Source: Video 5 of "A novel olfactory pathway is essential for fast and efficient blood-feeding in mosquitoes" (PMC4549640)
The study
The authors ask whether the yellow fever mosquito Aedes aegypti uses odorant receptors in its piercing mouthpart, the stylet, during blood-feeding. They use anatomy, gene expression, gene silencing with feeding tests on mice, and tests of single receptors in cultured cells.

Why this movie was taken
It is part of the receptor tests in cultured cells. Sf9 insect cells were transfected with the mosquito odorant receptor AaOr8 together with the co-receptor AaOrco, and loaded with the calcium dye Fluo-4 AM (brighter when calcium rises). The single panel is a confocal view in false colour; no colour bar is shown, but the scale appears to run from black and purple (low) through blue, green and yellow to red and white (high). The bottom label reads "Or8 trasfected cell" (sic). A top label, "1-octen-3-ol 10-2", absent from the first frame, names the test odour, a blood volatile, presumably at 10^-2 M. Images were taken every 2 s, up to 100 frames; the movie has no clock or scale bar, and many frames are repeats.

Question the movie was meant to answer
Does calcium in these cells change when the odour is given, and if so, in which cells, when and for how long?

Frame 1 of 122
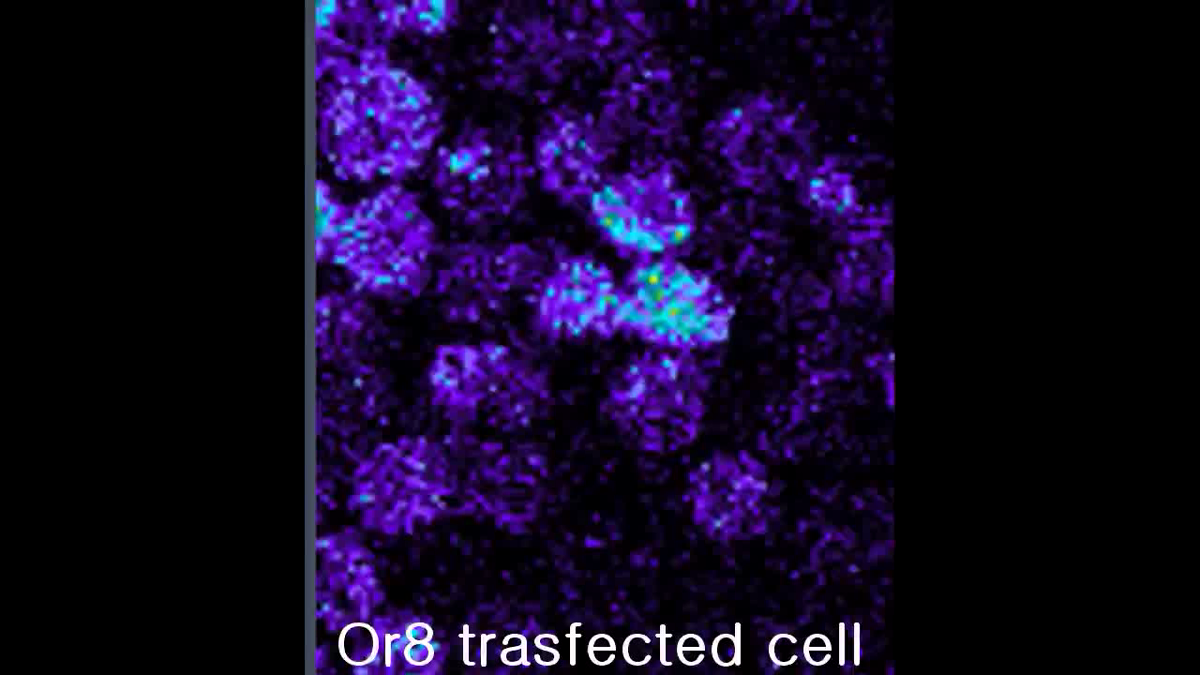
These Sf9 insect cells have been turned into artificial smell sensors, and before the odour arrives they sit at a low calcium baseline. Each successfully transfected cell should make AaOr8, which supplies odour specificity, and AaOrco, the shared co-receptor. In other work, such insect receptor pairs form cation channels in the plasma membrane that open directly on binding odour. Calcium then enters down its steep gradient, since pumps keep resting cytosol near 100 nM against millimolar levels outside, and Fluo-4 in the cytosol brightens. The experiment asks whether 1-octen-3-ol opens this channel.

No odour label is present yet, and most of the rounded cells give only weak, grainy Fluo-4 signal, close to the detection limit, as expected with few channels open. The cells are not equal, though: a small central cluster is already brighter, and one of its cells carries most of its signal in a crescent along one side, perhaps cytoplasm or dye-filled organelles pushed beside the nucleus. Higher resting calcium, spontaneous Orco channel opening or simply more dye could each explain the bright cells; Fluo-4 is a single-wavelength dye, so brightness alone cannot separate them. Nor does it reveal which cells carry the receptor, so each cell's change from its own baseline is what will count.

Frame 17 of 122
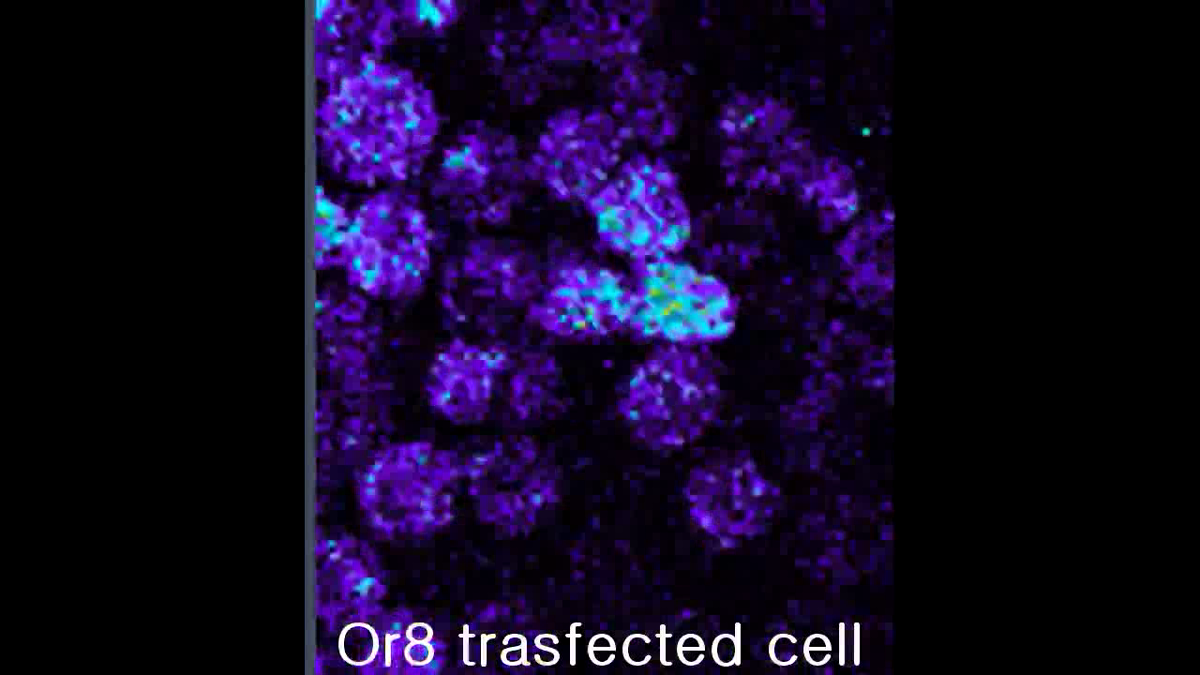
The cells are still at rest: no odour label has appeared, and no cell makes a calcium rise that stands clear of the frame-to-frame flicker. Resting cells hold this state by balancing a small leak of calcium inward against pumps that return it to the medium or to internal stores, so a steady Fluo-4 signal means the two are matched.

The same central cluster stays brightest throughout. Such a lasting difference argues against brief calcium spikes and fits a stable property of those cells, such as more dye or a higher resting level, perhaps from Orco channels that open without odour. The cell with the crescent now looks more evenly filled, and its neighbours are perhaps slightly brighter, but these shifts are small; a slow rise in leak or a slight change in focal plane could explain them. This quiet stretch gives each cell its own baseline for judging the odour.

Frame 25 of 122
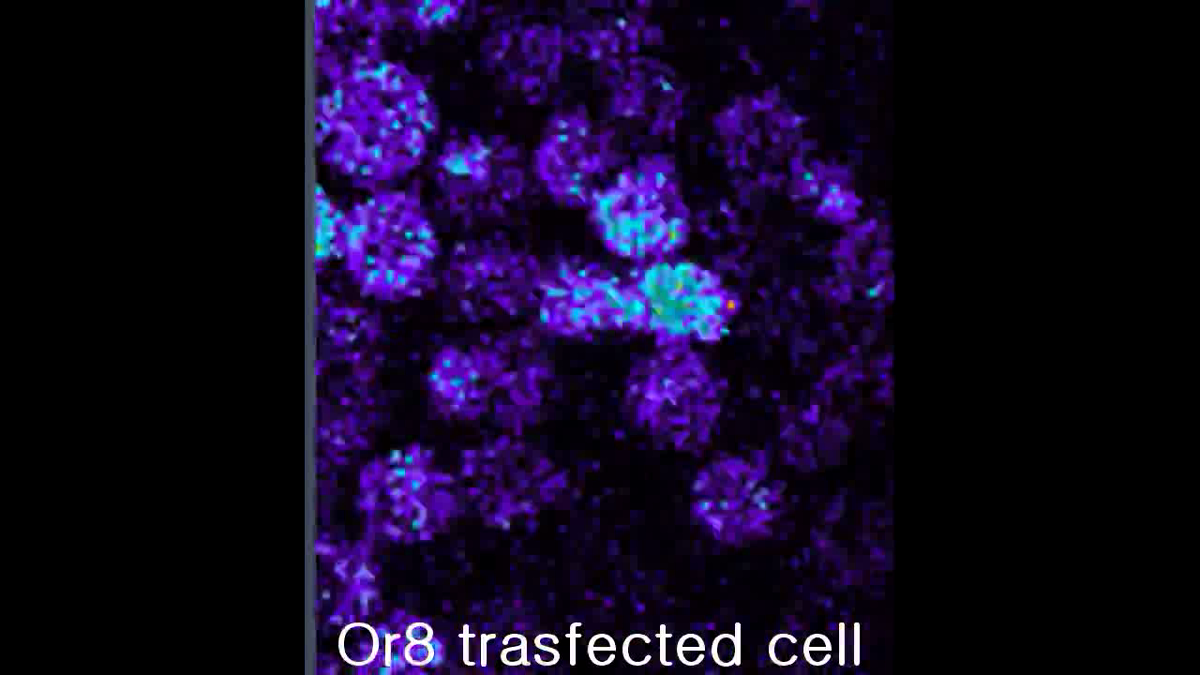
The cells are still at rest, with no odour label and no calcium rise that outlasts the flicker. The central cluster remains brightest and its cells keep about the same ranking. The slight brightening suspected earlier in their neighbours has not grown, which weakens the idea of a slowly increasing leak.

Within each cell, the brightest points jump about from image to image rather than persisting or spreading, so they are more likely noise from a faint Fluo-4 signal than local calcium release from stores. At one image every 2 s, a release lasting well under a second could be missed, but a whole-cell rise lasting several seconds should show, and none does. The bright cells also appear to touch one another, yet no rise passes between them. So if AaOr8/AaOrco channels open without odour here, the pumps are probably keeping pace with whatever calcium enters.

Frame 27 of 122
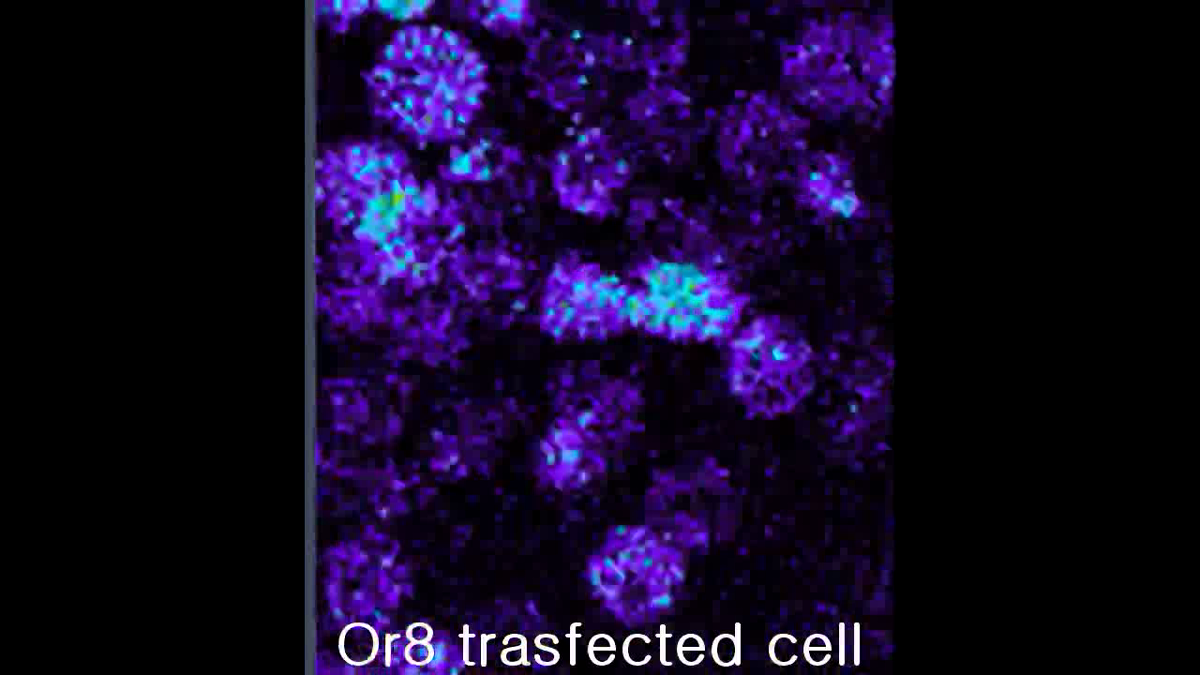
Loosely attached Sf9 cells have just been swept to new places, while firmly attached ones held on, and none shows a clear calcium rise. The shift happens in a single image step, far too fast for crawling. Several cells relocate while the lower pair of the bright central cluster stays put, and the bright cell that sat above the pair is gone from its place. A stage shift or focus change would affect neighbours alike, so a push of fluid is more likely, probably from adding the odour solution, although no odour label has appeared. A cut in the recording is also possible.

The pair that stayed keeps about its earlier Fluo-4 brightness, so neither the disturbance nor any odour already present has opened enough channels to raise calcium detectably. The brighter patch among the cells to their left coincides with rearranged, perhaps overlapping cells, so it need not be a response. The earlier baselines now serve only for cells that kept their places.

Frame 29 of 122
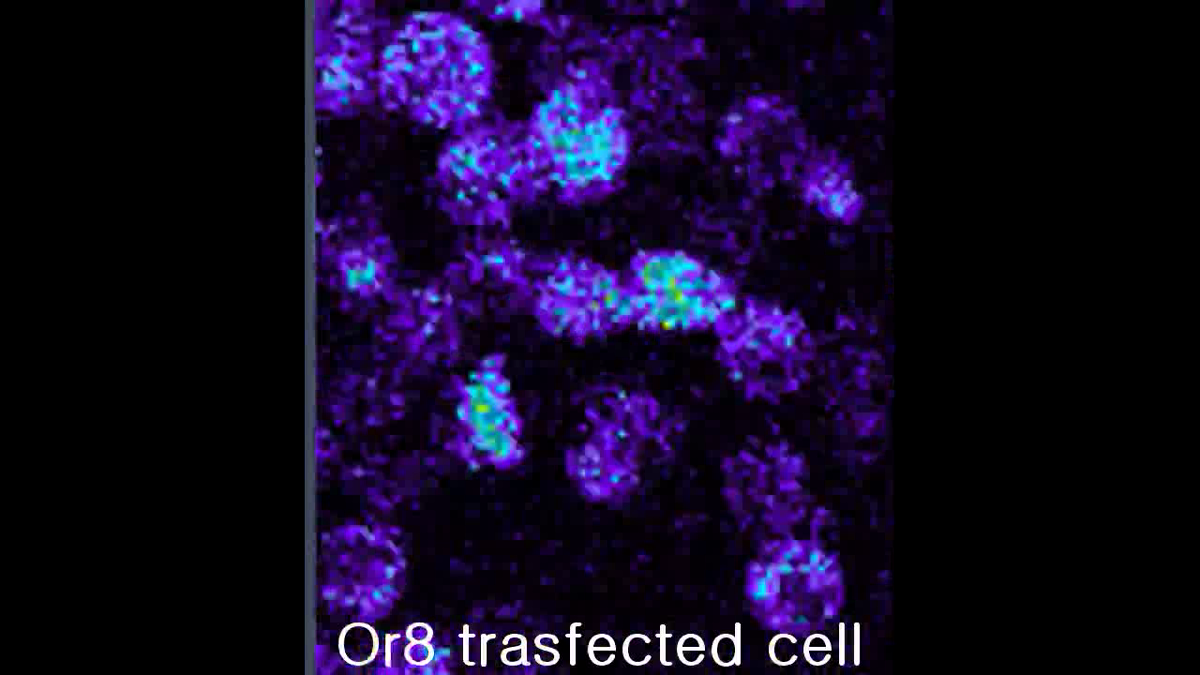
The loosely attached Sf9 cells are still being carried by moving fluid, and no cell yet shows a calcium rise that can be separated from this movement. Within one new image, the crowded group to the left of the bright pair breaks up, a bright round cell appears above the pair and an elongated bright one below and to its left. Since these cells cannot be traced to their earlier positions, their strong Fluo-4 signal may simply have arrived with them. A real calcium rise in a cell that had just moved would look the same, so they cannot count as responders.

The best evidence comes from the pair and its dimmer attached neighbour, which move only slightly. The brighter cell of the pair has a few stronger points, but its overall signal stays within the flicker. The bright patch to the left dispersed along with its cells, which favours overlap over a response. With no odour label yet, continued mixing after a fluid addition remains the likeliest cause.

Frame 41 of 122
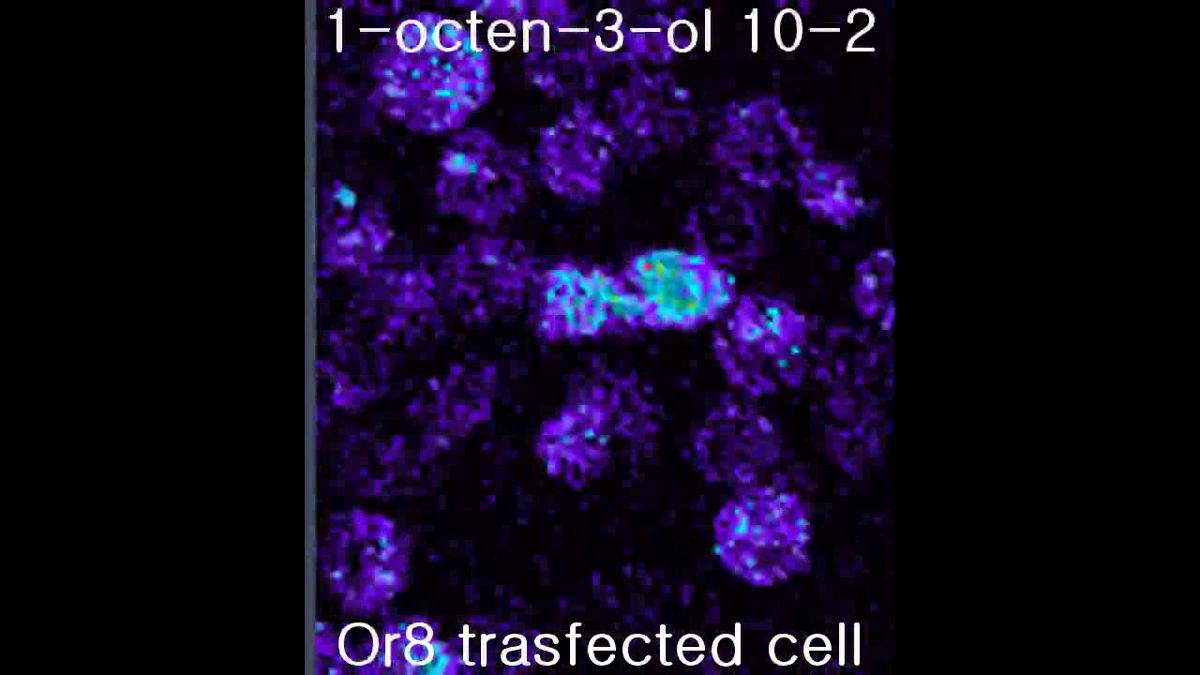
The odour label has now appeared, but the Sf9 population has not visibly responded: most cells keep weak Fluo-4 signals, so any AaOr8/AaOrco channels opening there are not yet outpacing the pumps. The label follows the fluid disturbance by several images, so the earlier movement may reflect preparation or delivery, with the odour still mixing in.

The attached pair is the place to watch. Its left cell flares when a bright, mobile body, perhaps the elongated cell that vanished from below, lodges against it, stretches upward and then disappears. Once the body has gone, the left cell falls back close to its resting level for two images, so that flare was mostly the visitor's own signal. In the newest image, the first acquired under the label, the cell itself stands about a quarter above rest on the display scale. One image is not enough to call this early channel opening. Its right-hand partner is more evenly bright, but its gain stays within the flicker. The bright round cell above drifted out of view, exposing a dim cell, so that apparent fall in signal is departure rather than calcium clearance.

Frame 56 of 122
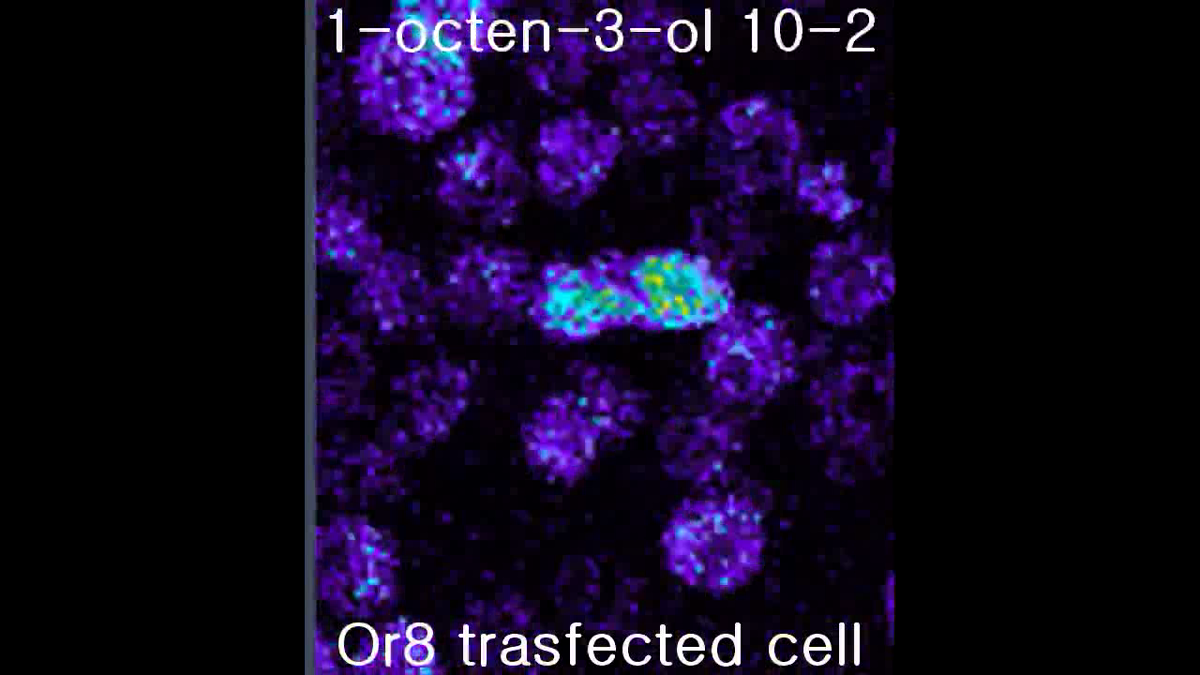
Both cells of the attached pair are now probably beginning a calcium rise, while the rest of the Sf9 population gives no broad response although the odour label has stayed on throughout. The left cell keeps its small gain over rest in nearly every image and then steps up at the end, to about 40% above its resting level on the display scale. The right-hand cell changes little at first, then gains stronger Fluo-4 points in its interior over the last three images and ends about 15 to 20% above rest. Each gain now exceeds the cell's own earlier flicker. Such a slow start fits calcium entry through AaOr8/AaOrco only slightly exceeding removal, perhaps as odour concentration builds up around the cells, but a small focal shift affecting the pair could mimic it.

Many surrounding cells drift gradually in one direction while the pair holds its place, suggesting weak residual flow past unevenly attached cells. The round cell below and to the right of the pair moves about half its width yet stays similarly dim, so movement alone is not raising its calcium. Low receptor expression or incomplete odour mixing could explain the silent majority.

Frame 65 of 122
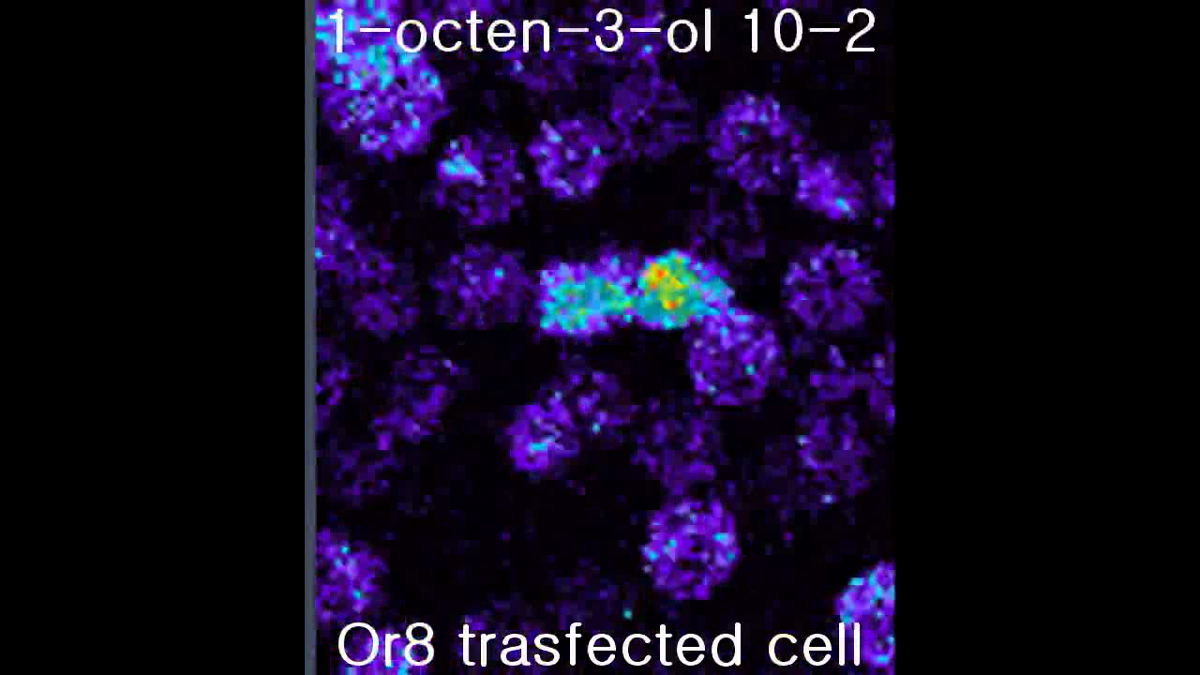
Both cells of the attached pair are now raising their calcium together, while the rest of the Sf9 population stays near baseline. The right-hand cell shows it most plainly: its Fluo-4 signal strengthens over successive images, and its brightest points gather and persist in one part of the interior instead of jumping about like the earlier noise. Its left partner also climbs, more evenly and from a lower level, and measured against its own rest it has gained at least as much. This strengthens the previous hint of a rise. Because it builds gradually, calcium entry through AaOr8/AaOrco may be slowly outpacing removal as odour accumulates.

Calcium entering across the whole membrane should spread through the cytosol, so the off-centre hot spot may mark thicker cytoplasm, dye-filled organelles or added release from stores. A local focus or shape change remains possible. The two cells rise without a visible wave from one to the other, which fits each answering the same odour.

Surrounding cells keep drifting but stay dim, which argues against a general effect of flow or odour. The brighter cell at the lower right edge drifted into view, so it has no baseline.

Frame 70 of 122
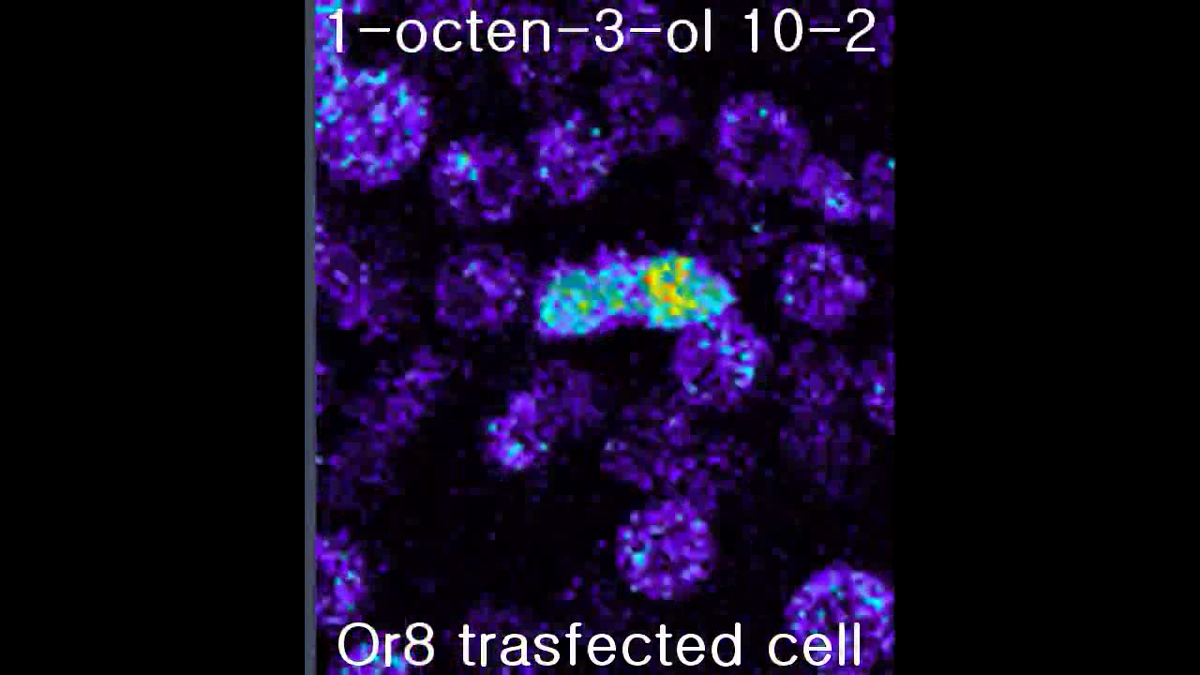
The attached pair is holding its probable calcium rise rather than clearing it. The right-hand cell's Fluo-4 signal first spreads more widely through the cell and stays high, while the most intense spot softens slightly. That pattern fits calcium equilibrating through the cytosol as entry, probably through AaOr8/AaOrco, comes nearer to balance with pumping. It makes a purely local release from stores less likely, although bright points still favour one region and a small shape or focus change could redistribute the signal. Only two new images, about 4 s, support this pause, so a true plateau is not established.

The left partner gains little in these two images but keeps what it had, well over half above its resting level on the display scale. The surrounding Sf9 cells keep drifting yet remain dim, including the lower-right cell now largely in view, whose few brighter points therefore do not mark a strong whole-cell response. With odour presumably reaching them all, differences in functional receptor expression could explain this selectivity, but the dye cannot show that.

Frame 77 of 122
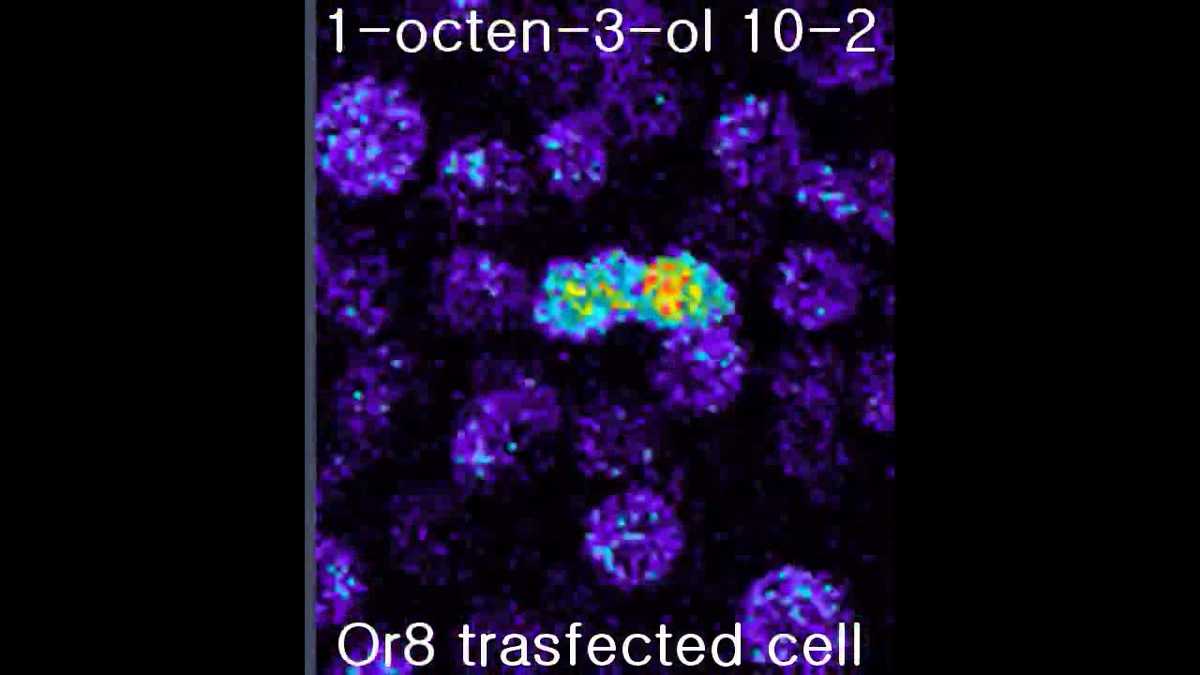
The pair's calcium rise is building again, and its two cells climb side by side. Over three new images, about 6 s, the right-hand cell's strongest Fluo-4 signal intensifies and covers more of its interior, meaning calcium entry, probably through AaOr8/AaOrco, still exceeds removal. The left cell gains by about the same fraction, roughly a fifth, and in the newest image shows stronger points across its middle and toward the contact zone. On the display scale both now stand at nearly twice their resting level or a little less, so the left cell looks weaker mainly because it started dimmer.

A parallel rise fits two receptor-bearing cells meeting the same odour at the same time. Fast calcium or messenger exchange through innexin gap junctions, which couple many insect cells, could also keep them in step, but no wave crosses the contact, so independent responses are the simpler reading. If the two are recent daughters, they could share receptor DNA, but this is a guess.

A focus shift affecting only the pair remains possible, but the drifting neighbours, still dim, show no general brightening.

